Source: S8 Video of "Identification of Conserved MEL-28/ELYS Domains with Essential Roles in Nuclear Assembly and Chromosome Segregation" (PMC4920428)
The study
The authors cut the C. elegans protein MEL-28 into pieces, fuse the pieces to GFP, and film where each goes in living embryos, to map what its different regions do. Parallel work was done with human ELYS in cultured cells.

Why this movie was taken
It compares two overlapping fragments that start at the same residue and differ in length. Both panels show living gastrulating C. elegans embryos under a confocal microscope. Top: GFP::MEL-28 residues 846-1350. Bottom: GFP::MEL-28 residues 846-1601. Both fragments are expressed from a heat-shock promoter (hsp-16.41), and the embryos also carry untagged normal MEL-28. On the left is the GFP fluorescence (white = more fragment); on the right, what appears to be the matching transmitted-light (DIC) view; the frames carry no labels. There is no separate DNA marker. One frame every 4.6 s for about 6 min; playback 60x. No clock or scale bar is printed.

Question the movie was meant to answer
Where in the cells is each fragment found, does this change as cells divide, and do the two fragments differ?

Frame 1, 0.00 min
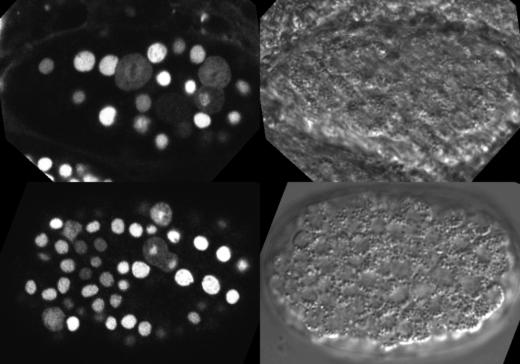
MEL-28/ELYS is a large nucleoporin that binds chromatin. In other work, full-length MEL-28 sits at nuclear pores in interphase, associates with kinetochores in mitosis, and helps start pore assembly on chromatin as daughter nuclei re-form (PMC7764596, PMC10355831). In these gastrulating embryos, normal MEL-28 still does that work, so each GFP fragment reports mainly where its own sequence can go. The test is whether residues 1351-1601 change that address, especially in mitosis, when the nuclear envelope becomes permeable and nuclear proteins disperse unless something holds them.

Most expressing cells are in interphase and have concentrated both fragments inside their nuclei, which fill with signal and show no distinct rim. Import and retention therefore appear to work. The missing rim does not rule out binding at pores: in a companion movie, full-length GFP::MEL-28 in embryos of this stage also fills the nuclei without a resolved rim, although it makes a sharp one in earlier, larger cells. Brightness differs between nuclei, probably from uneven heat-shock expression and focal depth.

A few cells are probably mitotic, their fragment spread through the whole cell. With 846-1350, two large cells are nearly uniform, with only faint central structure, while a neighbour keeps a brighter centre, perhaps a nucleus emptying or refilling. With 846-1601, several dispersed cells also hold a compact bright mass, which could be fragment bound to condensed chromosomes. Without a DNA marker, and before seeing these cells progress, that difference could reflect mitotic stage.

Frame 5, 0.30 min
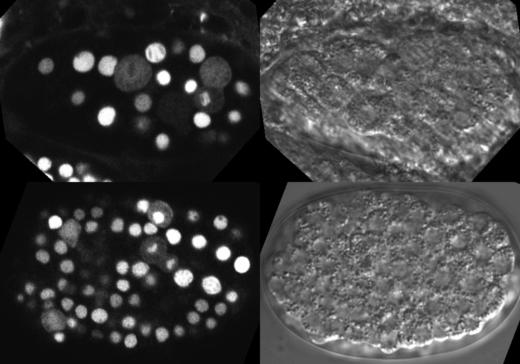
Several cells are in or near mitosis, and fragment 846-1350 now reveals a nuclear reorganisation. One interphase-bright nucleus, only faintly streaked at the start, develops sharper bright and dark bands within 18 seconds while the cytoplasm outside stays dark. The nuclear barrier therefore still holds, and the chromosomes are probably condensing in prophase. The dark bands may be chromatin that the fragment avoids, but only a DNA marker could settle that. The two large dispersed cells show no bright chromosome mass. Instead, the one beside the banded nucleus has a dark central bar, probably a metaphase plate from which the fragment is excluded. Another neighbour's bright centre persists as an irregular, banded patch.

With 846-1601, the joined pair of cells each keep a compact bright mass amid dispersed signal. The two cells look like sisters just finishing cleavage, so the masses could be chromosomes still carrying fragment or daughter nuclei starting to import it. In the cell above them, the mass brightens and rounds up, perhaps a daughter nucleus beginning import. However, many nuclei enter or leave view as focus shifts in this embryo, so some of that gain may be optical.

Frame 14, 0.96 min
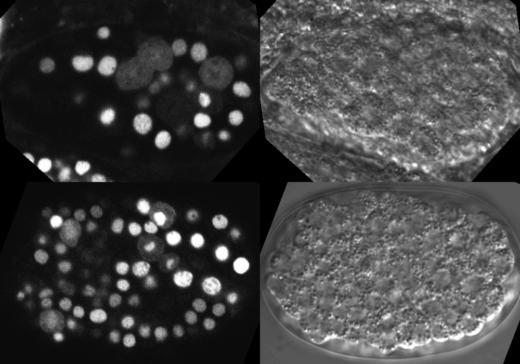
The banded nucleus with 846-1350 has entered mitosis, confirming the prophase reading. The fragment begins leaking into its cytoplasm by about 0.5 min, and within roughly 25 seconds the nuclear signal falls as the rest of the cell brightens. By 0.96 min the cell is almost uniform, as expected when the envelope becomes permeable and nothing holds the fragment strongly on chromosomes. In the dispersed cell beside it, the dark central bar fades as the cell elongates, consistent with a metaphase plate entering anaphase. The neighbour with the persistent bright patch behaves oppositely: its cytoplasm darkens while the patch becomes a smoother oval, so it is probably a daughter nucleus importing fragment again, although focus shifts in this embryo.

The compact 846-1601 masses of the joined pair could likewise be re-forming daughter nuclei, though the haze around them has barely thinned. Two other dispersed cells remain grainy without a compact bright mass. A cell followed through envelope breakdown is needed to learn whether this fragment can hold onto mitotic chromosomes.

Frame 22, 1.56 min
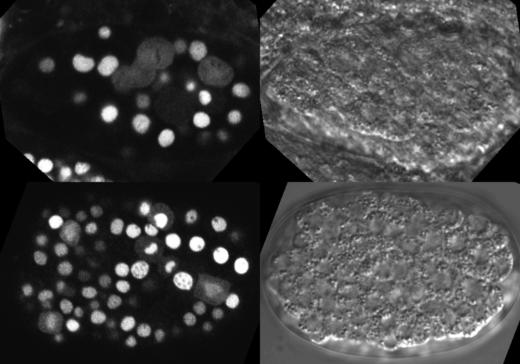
Fragment 846-1601 can now be followed through nuclear envelope breakdown. A mottled, probably prophase nucleus holds its signal until about 1.04 min, when a faint haze leaks around it. By 1.19 min most of the signal has escaped, and by 1.56 min it fills the whole cell. No compact bright chromosome mass remains, so most of this fragment, too, is mobile just after breakdown. A fuzzy, brighter centre persists. It could be weak chromatin binding, enrichment in the spindle region or incomplete mixing. In another dispersed cell, at the embryo's edge, the brighter centre has meanwhile narrowed into a bar across the cell by about 1.5 min. That is where a metaphase plate would lie, so some fragment may associate with aligned chromosomes.

In the joined pair, the lower cell's mass brightens into a bean shape as its cytoplasm darkens, supporting daughter-nucleus import. The nucleus beside the cell that broke down develops sharp dark holes, probably condensing chromatin or nucleoli excluding the fragment.

With 846-1350, one dispersed cell, the one that broke down by 0.96 min, now shows a dark central slit, probably a metaphase plate, while a round one becomes oval, perhaps entering anaphase.

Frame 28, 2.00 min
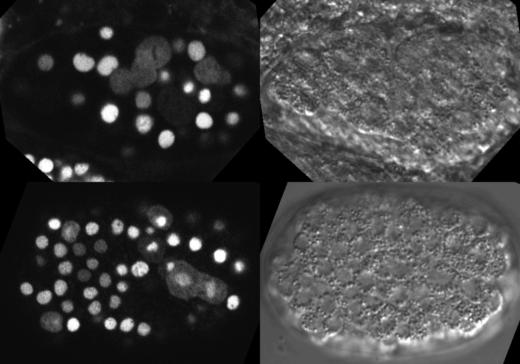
The neighbouring nucleus with 846-1601 now enters mitosis too, which favours prophase chromatin condensation as the source of its dark holes. Haze appears around it by about 1.78 min. By 2.00 min the holes have blurred and most of the nuclear signal has spread through the cell, leaving a weak central patch.

The cell that broke down first has moved on. Its fuzzy centre has narrowed into a brighter, elongated bar, about where a metaphase plate would form. That makes simple incomplete mixing unlikely. The cell at the embryo's edge goes further: its bar stays bright to about 1.8 min, then broadens into an X shape by 1.93 min, perhaps chromosomes beginning to separate, although the focus shifts here. A fraction of 846-1601 may therefore bind chromosomes, though spindle-region enrichment remains possible. With 846-1350, by contrast, the upper dispersed cell keeps a dark central slit, so residues 1351-1601 may add chromosome affinity.

Two other 846-1350 cells pinch into unequal-looking lobes, consistent with cytokinesis, but neither shows a refilling nucleus yet. Focus drift dims many 846-1601 nuclei, so their losses are not informative.

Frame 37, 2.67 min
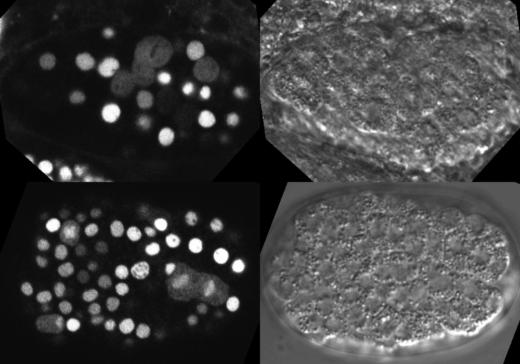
A cell at the embryo's edge now carries fragment 846-1601 into anaphase. Its X-shaped mass resolves into two bright bars on opposite sides of the cell by about 2.2 min, as expected for separating chromosome sets. The cell lengthens while the farther bar fades, probably leaving focus, and the nearer one stays bright. Nearby interphase nuclei do not split in this way, so the signal probably follows chromosomes. The two cells that broke down earlier remain mitotic. The first keeps its central bar, which looks narrower and sharper, and the second gathers its weak patch into a tilted band, probably as its chromosomes congress. No DNA marker confirms it.

Two other daughter nuclei finish reclaiming 846-1601. In the joined pair, most of the haze has gone by about 2.4 min and little is left at 2.67 min, while the masses become bright, smooth nuclei, strongly supporting import through a rebuilt envelope. The mottled nucleus becomes more coarsely reticulated but does not leak, consistent with prophase.

With 846-1350, the upper cell still excludes fragment from its slit. One cleaving cell now looks round because its smaller lobe pinched away and sank out of focus. A very faint, probably weakly expressing cell also divides in two, with no bright chromosome set in either half.

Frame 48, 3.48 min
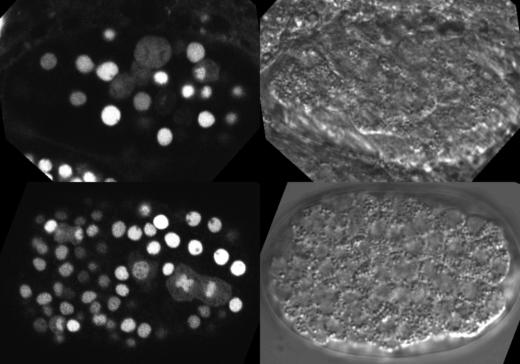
The longer fragment, 846-1601, travels with chromosomes through a second division. In a dispersed cell toward one end of the embryo, the central patch spreads into an X shape by 2.81 min, then resolves into a sharp band near one cell pole and a weaker one opposite, as expected for anaphase sets. That repeats the edge cell's sequence and favours chromosome association over general spindle enrichment. One metaphase-like bar in the large pair holds steady, while the other becomes X-shaped only at 3.48 min, probably at anaphase onset. Both bars have grown steadily stronger against their cytoplasm, from about 2.4 times at 2.4 min to about 4 times now, through chromosome compaction, more binding, or both. The reticulated nucleus dims as haze appears around it, confirming prophase and the start of envelope breakdown.

With 846-1350, the upper cell's dark slit persists until about 3.3 min, then breaks up into faint streaks, probably as sister chromosomes separate. In the rounded daughter of the earlier cleavage, a compact patch appears around 3.0 min and brightens as the remaining cytoplasm dims, consistent with a daughter nucleus importing fragment. One half of the very faint cell also gains a small bright streak from about 3.1 min, probably the same process.

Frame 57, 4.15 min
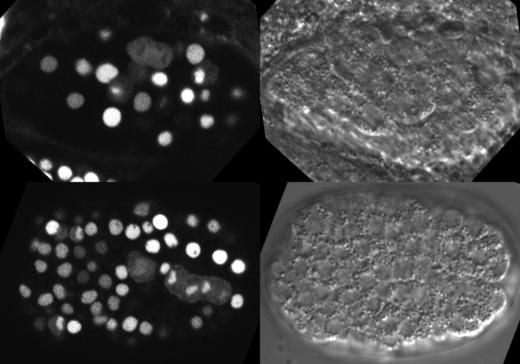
Both large cells with 846-1601 enter anaphase and carry fragment on the separating chromosomes. The X-shaped mass resolves into two bars by 3.56 min, confirming anaphase onset, and its neighbour's bar splits by about 3.85 min. All four sets stay brighter than the cytoplasm, though the outermost is faint by 4.15 min, perhaps out of focus. Because the bright signal was already present on the metaphase plates, it cannot be explained by daughter-nucleus import alone. The reticulated nucleus loses its fragment within about 15 seconds, leaving a dispersed cell with only a vague centre; plate-like enrichment therefore probably develops later, as chromosomes congress.

With 846-1350, the upper cell elongates and pinches into two lobes holding dark streaks, probably segregated chromosomes that still exclude the fragment. Its lower neighbour gains a bright patch from about 3.9 min, consistent with late, import-driven refilling. Residues 1351-1601 thus appear needed for mitotic chromosome association, though untagged MEL-28 could be assisting.

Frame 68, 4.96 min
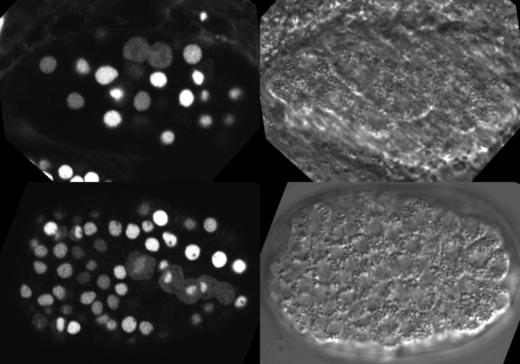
Both fragments can now be compared at the same stage, as cells cleave, and they still differ. With 846-1350, the upper cell's furrow deepens until two round daughters sit side by side at 4.96 min. Both are filled almost evenly, with the dark streaks fading and no bright nucleus yet. With 846-1601, the large pair of cells also pinches into lobes, but compact bright chromosome sets persist while the cytoplasm is still hazy. The outermost set remains too faint to judge, so this comparison rests on three sets.

The shorter fragment's absence from chromosomes is therefore not just a matter of mitotic stage. Its lower neighbour shows what comes later: the patch brightens and the surrounding haze disappears, consistent with import into a re-formed nucleus. A similar clearance around an 846-1601 mass near the embryo's edge suggests that both fragments end up there.

The recently broken-down 846-1601 cell begins to repeat the plate sequence. Its diffuse centre narrows into an elongated band from about 4.3 min and a clearer oblique bar by 4.96 min, about a minute and a half after breakdown, probably as its chromosomes congress.

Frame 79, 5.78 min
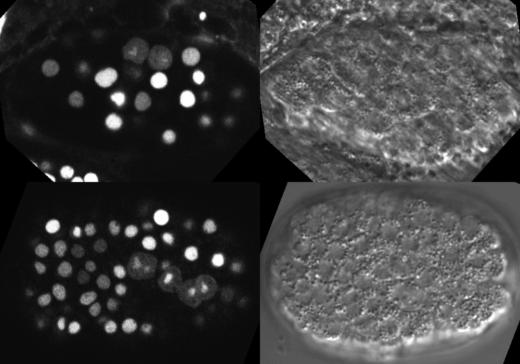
Fragment 846-1350 now begins to concentrate inside the newly separated upper daughters, reversing its earlier exclusion from chromosomes. Both cells stay almost even until about 5.4 min. A small, irregular bright patch appears near the centre of one by 5.48 min and of its sister by 5.63 min, and both sharpen by 5.78 min. This roughly two-minute lag after chromosome separation fits import into daughter nuclei as their envelopes re-form, although late binding to decondensing chromatin could also contribute.

With 846-1601, three daughters of the large pair round up, and their compact masses grow more prominent while the surrounding haze thins but persists. These cells therefore probably add nuclear import to fragment already carried on the chromosomes. The fourth daughter fades from focus and remains uninformative.

The later 846-1601 cell passes from metaphase into anaphase. Its oblique bar sharpens into a clear plate between about 5.1 and 5.5 min, broadens into an X at 5.63 min and resolves into two separate bright patches by 5.70-5.78 min, about two minutes after its envelope broke down. Because this one cell is followed from breakdown through plate to splitting, and repeats what the earlier cells did, it strengthens the case that 846-1601 rides on mitotic chromosomes, still without a DNA marker to prove it.

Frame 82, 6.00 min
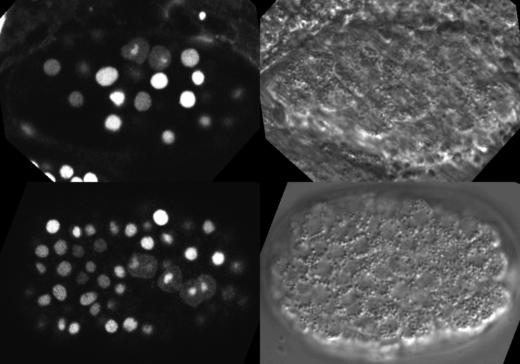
Fragment 846-1350 continues to accumulate in the upper daughters. Each irregular patch becomes brighter and better defined over these 13 seconds: one is an elongated, bent mass, its sister's a smaller spot. The cytoplasm is still hazy, so refilling has only begun. The gain after exclusion throughout anaphase still favours import into re-forming nuclei, with late binding to chromatin not ruled out.

The three in-focus daughters with 846-1601 hold their compact bright masses but change little, and their cytoplasm has not cleared, so they have yet to finish reclaiming the dispersed fragment.

The later 846-1601 cell continues anaphase. It becomes boxier as its two bright patches move farther apart toward opposite sides. One stays bright while the other dims into the haze, probably because the division axis is tilted and that chromosome set is leaving focus.

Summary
MEL-28 fragments cycle between nuclei and cytoplasm as these embryonic cells divide. Interphase nuclei concentrate both fragments. When an envelope becomes permeable, most fragment spreads through its cell within about half a minute: about 0.4-0.96 min for 846-1350, and about 1.04-1.4 min, 1.7-2.0 min and 3.4-3.7 min in three 846-1601 cells.

Their mitotic behaviour then differs. Fragment 846-1350 leaves a dark bar, slit or streaks where chromosomes probably lie (0-0.5 min in one cell, roughly 1.56-4.96 min in the upper cell). Fragment 846-1601 gathers on plate-like bars from about 1.5 min. In five cells the bar broadens to an X and splits, beginning at about 1.9, 2.8, 3.5, 3.8 and 5.6 min, and the in-focus sets stay bright through cleavage.

As daughters re-form, both fragments end up in nuclei. The upper 846-1350 daughters begin refilling only at about 5.4-5.6 min, whereas 846-1601 daughters add import to fragment already carried on chromosomes. The large pair's daughters are still hazy at 6 min; the joined pair had nearly cleared theirs by 2.7 min.

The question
Largely yes, and the main contrast is convincing. Both fragments fill interphase nuclei (0.00 min) and disperse in mitosis. Only 846-1601 then concentrates in chromosome-like plates (2.67 min) and separating sets, while 846-1350 is excluded from the slit (1.56, 2.67 min) and almost even in cleaving cells (4.96 min). Just before anaphase the 846-1601 plates are about four times brighter than their cytoplasm, similar to one full-length GFP::MEL-28 cell measured in a companion movie. Residues 1351-1601 therefore appear necessary, within this fragment, for mitotic chromosome association. The movie cannot show whether they suffice alone, whether the fragment sits on chromatin generally or at kinetochores, or whether either fragment reaches pores, because full-length protein shows no resolved rim at this stage either. Limits are one embryo per fragment, few divisions, no DNA marker, drifting focus, possibly unequal expression and normal MEL-28 present.

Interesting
1. Prometaphase gap: after breakdown, 846-1601 shows only a diffuse centre, and bars sharpen about a minute or more later in three cells, then strengthen until anaphase. The 846-1350 slit also takes about a minute to become clear after breakdown, so scattered chromosomes congressing probably explain much of the delay. Regulated binding could add to it. I am fairly sure of the delay, less of the cause. Film with mCherry-histone H2B in z-stacks, measuring signal per DNA; test phosphosite mutants.

2. Prophase texture: the 846-1601 nucleus becomes coarsely reticulated before breakdown (1.56-3.3 min), and the 846-1350 nucleus becomes banded (0-0.5 min). The bright network could be condensing chromatin already bound, or nucleoplasm around excluded chromatin, and the answer might differ between fragments. I cannot decide; a histone marker would, and photobleaching would compare their retention.

3. Refilling time: the upper 846-1350 daughters wait roughly two minutes after chromosome separation before visible accumulation, a little over a minute after the furrow appears. Another cleaving 846-1350 cell, furrowed by 1.93 min, refills from about 3.0 min, a similar interval. This could report when import resumes. Confidence is moderate, from two divisions. Co-film an NLS reporter and a pore marker, and ask whether 846-1601 expression changes the timing.

